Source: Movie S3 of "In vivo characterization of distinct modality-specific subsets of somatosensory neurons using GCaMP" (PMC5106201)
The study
The authors use genetically encoded calcium indicators to record the activity of dorsal root ganglion (DRG) sensory neurons, in culture and in live anaesthetised mice, and ask which kinds of painful stimuli individual neurons respond to.

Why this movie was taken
It is part of the tests of indicator sensitivity in culture. DRG neurons from Pirt-GCaMP3 mice express GCaMP3 (shown in grey, brighter when calcium rises). They were dissociated, plated on glass coverslips and kept 15 to 40 hours. In the perforated-patch configuration, held at −60 mV, a neuron is given a train of 50 action potential-like pulses (2 ms, from −60 to +50 mV) at 1 Hz. Companion movies use 0.5 and 10 Hz. Single panel, inverted fluorescence microscope, 40× oil objective, 65 frames acquired at 1 per second (about 65 s), played faster than real time. The frames of the train's start and end are not stated, nor is the position of the stimulated cell. No scale bar or clock.

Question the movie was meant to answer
Does GCaMP3 fluorescence change during a 1 Hz train of pulses, and if so where, when and how?

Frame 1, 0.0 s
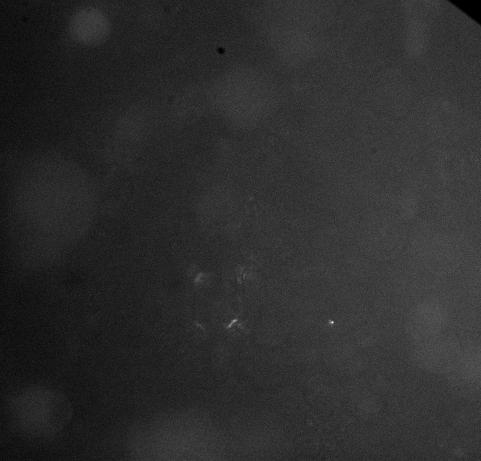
These are dissociated DRG neurons, the cell bodies that normally relay touch, heat and pain from the skin to the spinal cord, here cut off from their targets and carrying GCaMP3 in the cytosol. When such a neuron spikes, voltage-gated calcium channels open, and calcium enters during the spike and especially as the membrane repolarises. Calcium-bound calmodulin then reshapes the fluorescent domain and GCaMP3 brightens, until pumps, exchangers and organelles clear the ion.

The perforated patch imposes this spike-like voltage on one neuron while largely keeping its own buffers and indicator inside. At 1 Hz, the question is whether each 2 ms pulse admits enough calcium to detect, and whether one second is enough to clear it or the calcium builds up. The unpatched neighbours serve as controls, since they should not receive the command.

For now the neurons look quiet. Several somata of different sizes appear as faint, blurred discs barely above background, and none stands out strongly, as expected when resting calcium leaves most GCaMP3 unbound. Uneven background makes brightness hard to compare between cells, so each must be judged against its own baseline. The patched neuron cannot be identified yet, nor whether the train has begun.

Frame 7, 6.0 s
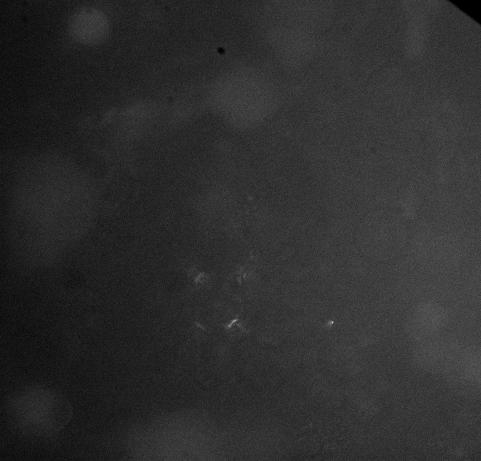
One neuron is now taking up calcium while its neighbours stay at baseline. Through 4 s nothing exceeds the frame-to-frame flicker. At 5 s GCaMP3 brightens most in a thin, streaked structure off to one side of a large, blurred soma, by about 15% in its far part but only about 2% in the soma. By 6 s the brightening spreads back along a band that reaches the soma, and the soma itself is about 6% above its baseline. The band is probably a neurite regrown in culture. A diffuse patch just beside its far part was already there at 0 s, so it is probably a separate cell or other structure that the neurite passes.

A thin process has much membrane per volume, so the same channel opening raises its calcium faster than in a large soma, which could explain why it shows first. The jump at its far part within a single frame would suit the first one or two pulses. The restriction to one cell suggests this is the patched neuron early in its train. Spontaneous firing is still possible, and a sustained rise would support the train.

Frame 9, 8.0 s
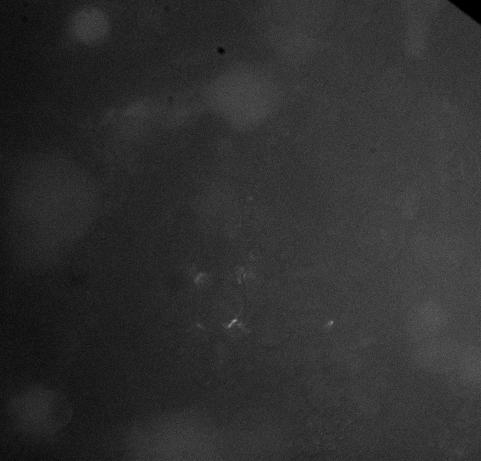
Calcium is probably still building up in the responding neuron, and the rise is moving from the thin process into the cell body. Between 6 and 8 s the far part of the process holds its GCaMP3 signal, while the part next to the soma roughly doubles its rise and the soma goes from about 6% to 14% above its baseline. The signal is now continuous from the soma outward, which supports a single neuron with its neurite. The neighbouring somata show no comparable lasting rise, which argues against a change in illumination and makes a focus shift less likely.

A gradual climb over several seconds fits a 1 Hz train in which each brief pulse adds a little calcium before the last load is fully cleared. GCaMP3 would favour this pattern, because it binds calcium cooperatively (Hill coefficient about 3; PMC4630588) and reports small loads weakly, and its decay can outlast the calcium. One frame per second cannot separate calcium build-up from lingering indicator signal, or resolve single pulses. Spontaneous firing is less likely but not excluded.

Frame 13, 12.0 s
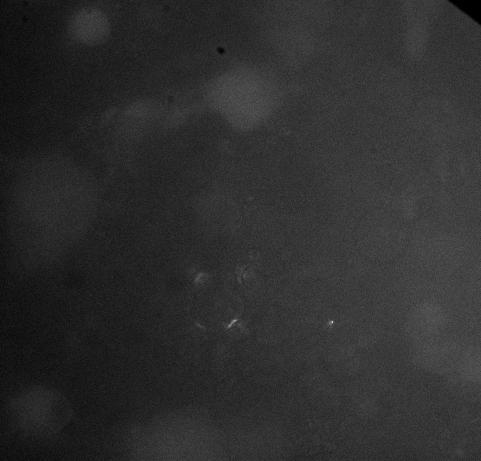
The cell body is now carrying the calcium rise, while the far process has levelled off. From 8 to 12 s the responding soma's GCaMP3 signal climbs in small steps from about 14% to 27% above its baseline, until its whole disc stands clear of the background. The far part of the process holds steady, and the part next to the soma gains only a little more. The neighbouring somata stay at their own baselines, so a focus or lamp change is unlikely to explain it.

This order fits the geometry suggested earlier. A thin process loads quickly but also clears quickly across its large membrane, so influx per pulse and extrusion probably balance within a few seconds. The soma has more volume to fill and clears more slowly, so each pulse probably leaves a residue and the total keeps growing. Roughly seven seconds of sustained rise in one cell strengthens the case that this is the patched neuron in its 1 Hz train, though no single pulse is resolved.

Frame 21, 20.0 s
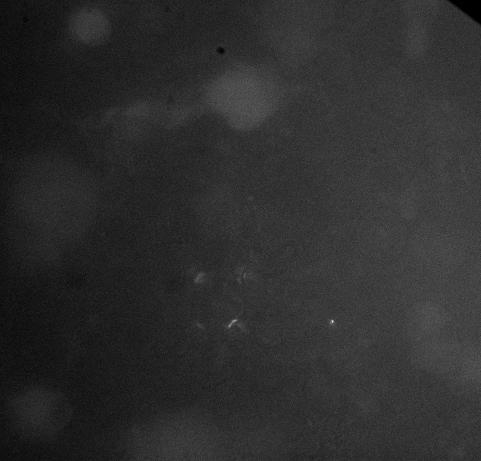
The responding neuron is approaching a steady state, in which the calcium entering with each pulse is nearly matched by what it removes before the next. From 12 to 18 s its cell body keeps gaining GCaMP3 signal at a slowing rate, from about 27% to 34% above its baseline, and then flattens near 36% by 20 s. The process also gains slightly, mostly around 16 to 18 s, and the neighbouring somata show no lasting change.

Extrusion by membrane pumps and uptake into the endoplasmic reticulum speed up as calcium rises, so a repeated fixed load should settle at a plateau. In sensory neurons the plasma-membrane calcium pump dominates extrusion after small loads, helped by the reticulum, while mitochondria join in during larger ones (PMC3481352). This signal cannot show which route dominates here. Declining influx through inactivating channels could also flatten the curve. Bleaching is unlikely, because the neighbours do not fade.

A maintained response fits a regular imposed train better than an isolated spontaneous burst. If the train began near 5 s, 50 pulses would last until about 54 s, so a decline around then would be a useful test.

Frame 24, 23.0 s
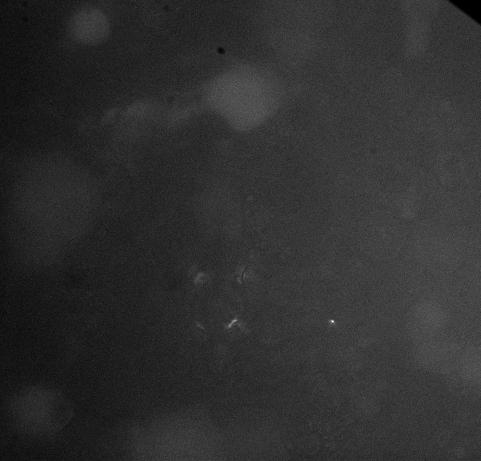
The responding neuron is holding its calcium at a raised level, with no visible change beyond flicker. From 20 to 23 s its cell body keeps the GCaMP3 signal it had reached, the process stays faintly visible, and the neighbouring somata remain at their own baselines.

Three more seconds without a further climb or a fall support the plateau suggested earlier. If the train is running, each pulse now probably brings in about as much calcium as the cell removes before the next. Indicator saturation does not explain the levelling, because the same soma rises about five times further above its baseline in the companion 10 Hz movie. One frame per second, about the same rate as the pulses, also hides any ripple within each cycle. In the 0.5 Hz companion the signal does rise and fall with each pulse, most of all in the thin process, so a flat trace here does not mean that calcium is constant between pulses.

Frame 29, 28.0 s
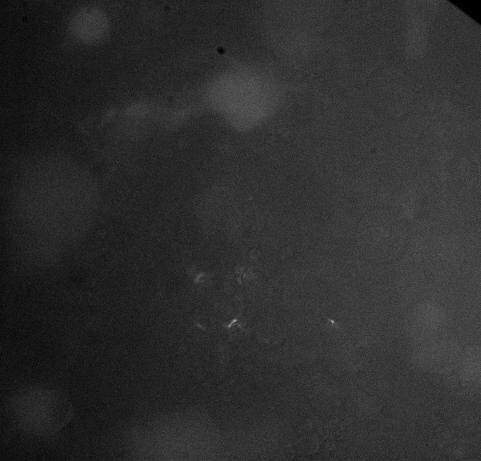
The responding neuron is still holding its raised calcium load, with no lasting rise or fall. From 23 to 27 s its cell body keeps essentially the same GCaMP3 signal and the process remains visible. The slight dimming at 28 s also affects the background, so it is not evidence of calcium clearance. The process looks a little crisper at 28 s, but a small focus shift could explain that, so it should not be read as new influx there. The neighbouring somata show no response of their own.

If the train began near 5 s, about 23 pulses have now been delivered, and the plateau has lasted since about 20 s. That steadiness gives no sign of strong cumulative channel inactivation, which would be expected to lower the signal gradually. The long rest at −60 mV between 2 ms pulses probably lets most channels recover, while the perforated patch limits loss of the cell's own regulators. A balanced fall in both influx and clearance could look the same.

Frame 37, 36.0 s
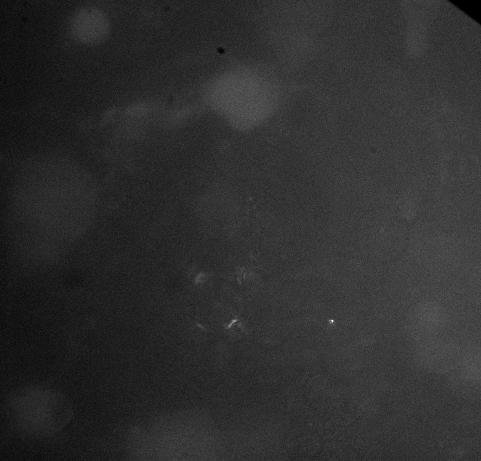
The responding neuron is still holding its raised calcium, with no clear change beyond flicker from 28 to 36 s. Its cell body keeps a similar GCaMP3 signal and the process remains faintly visible. If the train began near 5 s, about 31 pulses have been delivered.

At such a plateau, mean calcium depends on how much enters per pulse, how often pulses arrive and how quickly the cell clears them. The soma therefore acts as a slow integrator of firing rate. The companion movies show the same neuron and fit this: its soma averages roughly 9% above baseline at 0.5 Hz, stays near 35% here, and reaches about 170% within seconds at 10 Hz. The more than proportional step from 0.5 to 1 Hz could come from build-up, from the indicator's cooperativity, or both.

The neighbouring somata still show no lasting response. In intact ganglia, sensory neurons can excite one another through released ATP and coupling via satellite glia, but no other cell body here shows such spread. A faint line along the edge of one large neighbour is slightly brighter than at rest while that cell's body is not, so it is more likely a fine branch of the responding neuron than a response of the neighbour.

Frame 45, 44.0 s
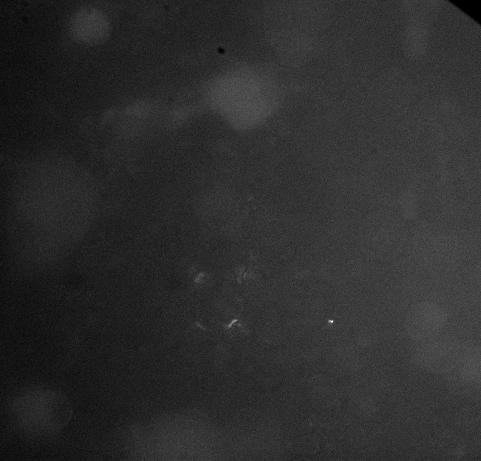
The responding neuron is still holding most of its calcium load, with a slight sag from 36 to 44 s. Its cell body loses a few per cent of its raised GCaMP3 signal and the process falls by a similar or slightly larger amount. The neighbouring somata stay at their own baselines, so bleaching or a dimming lamp does not explain it.

If the train began near 5 s, about 39 pulses have been delivered, with roughly ten to go. In a freely firing sensory neuron, accumulated calcium would open calcium-activated potassium channels, which can deepen the afterhyperpolarisation and slow firing. If this is the patched neuron, the clamp removes that feedback at the soma by fixing both pulse rate and voltage, which probably helps keep the load so even.

Control is weaker in a long neurite. A small bead far from the soma, probably on one of its fine branches, is also brighter than at rest. That would fit spikes escaping the clamp and running outward, as somatic stimulation makes cultured sensory neurites do in pig (PMC4583387), though passive spread and link to this cell are not settled here.

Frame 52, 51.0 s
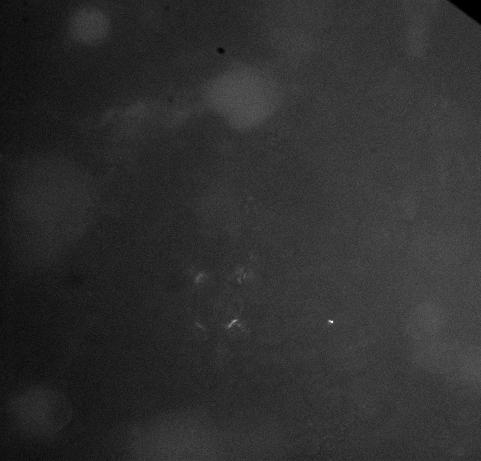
The responding neuron keeps most of its calcium load but is slowly losing some of it while the train probably still runs. From 44 to 51 s its cell body's raised GCaMP3 signal drifts down to about nine tenths of its earlier plateau, and the process declines alongside it. The neighbouring somata stay at their own baselines, so this is not general bleaching. Gradual channel inactivation or faster clearance could lower the load. A slow slip of frame times relative to the pulses could also do it, by catching the signal later after each pulse.

If the train began near 5 s, about 46 pulses have been delivered. The start could be slightly earlier, because GCaMP3's cooperative binding may hide the first small loads, so the train could be ending about now.

When influx stops, the decay should expose clearance alone. If the geometry suggested earlier is right, the thin process should dim before the large soma. A slow tail in the soma could come from mitochondria returning stored calcium, as known in DRG neurons after larger loads, though this load may be too small.

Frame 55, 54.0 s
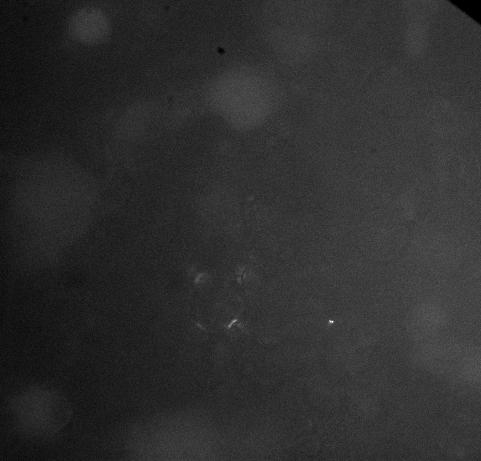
Calcium entry has probably just stopped, and the responding neuron is starting to clear its load. Through 53 s the cell body and process stay near their raised level. At 54 s the process has lost about two thirds of its raised GCaMP3 signal, while the soma has lost a little over a third and still stands out. The diffuse patch left beside the far process looks as it did at rest, so it is not undrained neurite. The neighbouring somata do not dim with them, so a lamp or focus change is unlikely.

The timing fits a 50-pulse train that began near 4 to 5 s, and the order matches the prediction that the process would lead. With influx gone, its large membrane area per volume probably lets pumps lower calcium within about a second. The soma has more cytoplasm to empty through relatively less membrane, so it should lag. GCaMP3's own unbinding also limits how fast either can fade: fluorescence of such indicators decays at about 1 to 5 per second (PMC4630588), so the process may be falling nearly as fast as the sensor allows. Continued dimming of the soma would confirm the end of the train.

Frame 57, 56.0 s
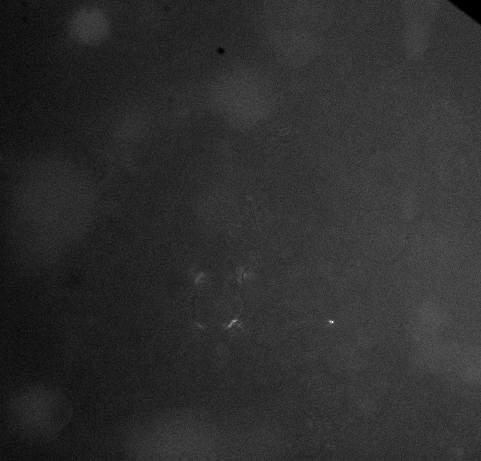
The responding neuron is now clearly clearing its calcium load, which confirms the decline predicted for the end of the train. Its cell body loses GCaMP3 signal in steps at 55 and 56 s, until only about a sixth of its raised signal is left, while the process is almost back to its resting level. The neighbouring somata keep their own baselines. A fall in one cell, close to 50 s after its rise began, makes it very likely that this is the patched neuron and that influx has stopped.

The plateau was therefore probably a running balance: once entry ceases, pumps and uptake into organelles empty the soma with a time constant of about 2 s, against about 1 s in the process. These are upper limits on the calcium itself, since the indicator's unbinding adds to both. The lead of the thin process is what its larger membrane area per volume predicts.

The soma falls much faster than it rose. A cooperative indicator would exaggerate that difference, staying dim while calcium first builds and dropping steeply once calcium starts to fall. There is no sign so far of a long mitochondrial tail, though a small one could be hidden.

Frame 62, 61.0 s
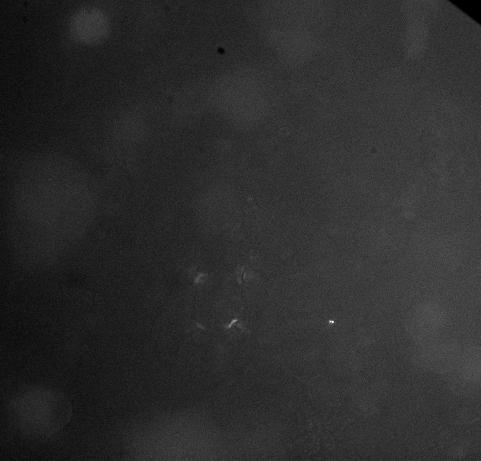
The responding neuron has finished its clearance and is settling at rest. Its cell body loses the last of its raised GCaMP3 signal, with about 5% left at 58 s and none measurable by 60 s, remaining as a faint disc at 61 s. The process reached its resting level a little earlier, by about 57 s. The neighbouring somata keep their own baselines, and no new rise suggests that the neuron goes on firing after the train.

A fall that is quick at first and then tapers is expected when pumps and organelles remove calcium: extrusion slows as free calcium approaches its resting level. The remaining glow is probably the indicator's resting fluorescence. A small residual load, perhaps calcium returning from mitochondria, could be hidden within it.

The diffuse patch beside the far process is still faintly visible, as it was at the start, so it does not show slow clearance in the neurite.

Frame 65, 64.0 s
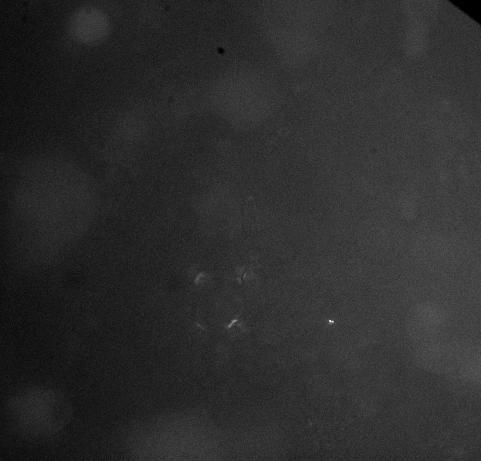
The responding neuron is at rest, with no change beyond flicker from 61 to 64 s. Its cell body remains a faint, blurred disc at the brightness it had before the rise, with no second rise, and the neighbouring somata stay at their own baselines. About ten seconds after influx probably stopped, clearance is complete within what this indicator can show, though a small residual load could go unseen. The return to the starting level also shows that bleaching was negligible.

Over the whole movie, GCaMP3 rose in one neuron from about 5 s, levelled off near 20 s, sagged by about a tenth from the mid-30s, and fell from 54 s. That duration fits 50 pulses at 1 Hz, although the train itself is not marked. The indicator thus reports sustained low-rate activity as a modest, maintained rise of about 35% in the soma, probably a balance between entry and removal. Individual pulses were not resolved. The thin process, continuous with the soma, led it both in loading and in clearing.

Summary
Sensory neurons of the DRG turn spikes into calcium signals: depolarisation opens voltage-gated channels, calcium enters, and pumps and organelles remove it. GCaMP3 reports the balance, with a lag. Here the other cell bodies stayed at their own baselines throughout. One large neuron began to brighten at 5 s, first in the far part of its thin neurite, then along the neurite toward the soma, then in the soma. The soma's signal climbed for about 13 s and levelled off near 20 s at about 35% above its baseline, probably because each pulse's entry was matched by removal before the next. It sagged by about a tenth from the mid-30s to 53 s without any fading of its neighbours. At 54 s the neurite lost about two thirds of its raised signal and the soma over a third. The decay took about 1 s in the neurite and 2 s in the soma (time constants), and the soma was at its starting level by 60 s. The companion 0.5 and 10 Hz movies show the same neuron as the main responder, and at 0.5 Hz its signal follows the pulses for close to 100 s, so it is almost certainly the patched cell.

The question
Yes, GCaMP3 fluorescence changes, in one soma and its neurite, with faint changes in fine lines and beads that are probably its branches, while neighbouring somata show no lasting response. The rise begins at 5 s, is strong by 12 s, is maintained at 36 s, and falls from 54 s. By 64 s the soma matches its 0 s state. The movie answers where, when and how for the sustained response. The train and the patched cell are unmarked, so the link to the pulses rests on the roughly 50 s duration, the restriction to one cell and the companion movies. Sampling once per second cannot resolve single-pulse transients or separate calcium build-up from slow indicator decay.

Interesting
1. The neurite loads and clears before the soma. Its far part reaches most of its signal within one or two frames, while the soma takes about 5 s to reach half. In the 0.5 Hz companion the far neurite loses most of each pulse's signal before the next, while the soma keeps about half. That the neurite leads is well supported. High membrane area per volume is the likely reason, but spikes invading the neurite or denser channels there could contribute. Fast line scans across both compartments, with and without sodium-channel block, would test it.

2. The signal grows more than in proportion to rate. The same soma averages about 9% above baseline at 0.5 Hz, about 35% at 1 Hz, and reaches about 170% during the short 10 Hz train, so GCaMP3 is not saturated at 1 Hz. Residual calcium and the indicator's cooperative binding (PMC4630588) could both produce this, and camera offset makes the percentages approximate. A ratiometric dye such as fura-2 in the same cell would separate them.

3. The soma recovers within seconds, with no long tail. After 10 Hz the same soma instead declines along a shoulder lasting about 20 s. In sensory neurons such a shoulder has been taken as a sign of mitochondrial buffering, which is not engaged by small loads (PMC3481352). Mitochondria may therefore be little used at 1 Hz and recruited at 10 Hz. Confidence is moderate to low. A mitochondrial calcium sensor, or blocking the uniporter, would test it.

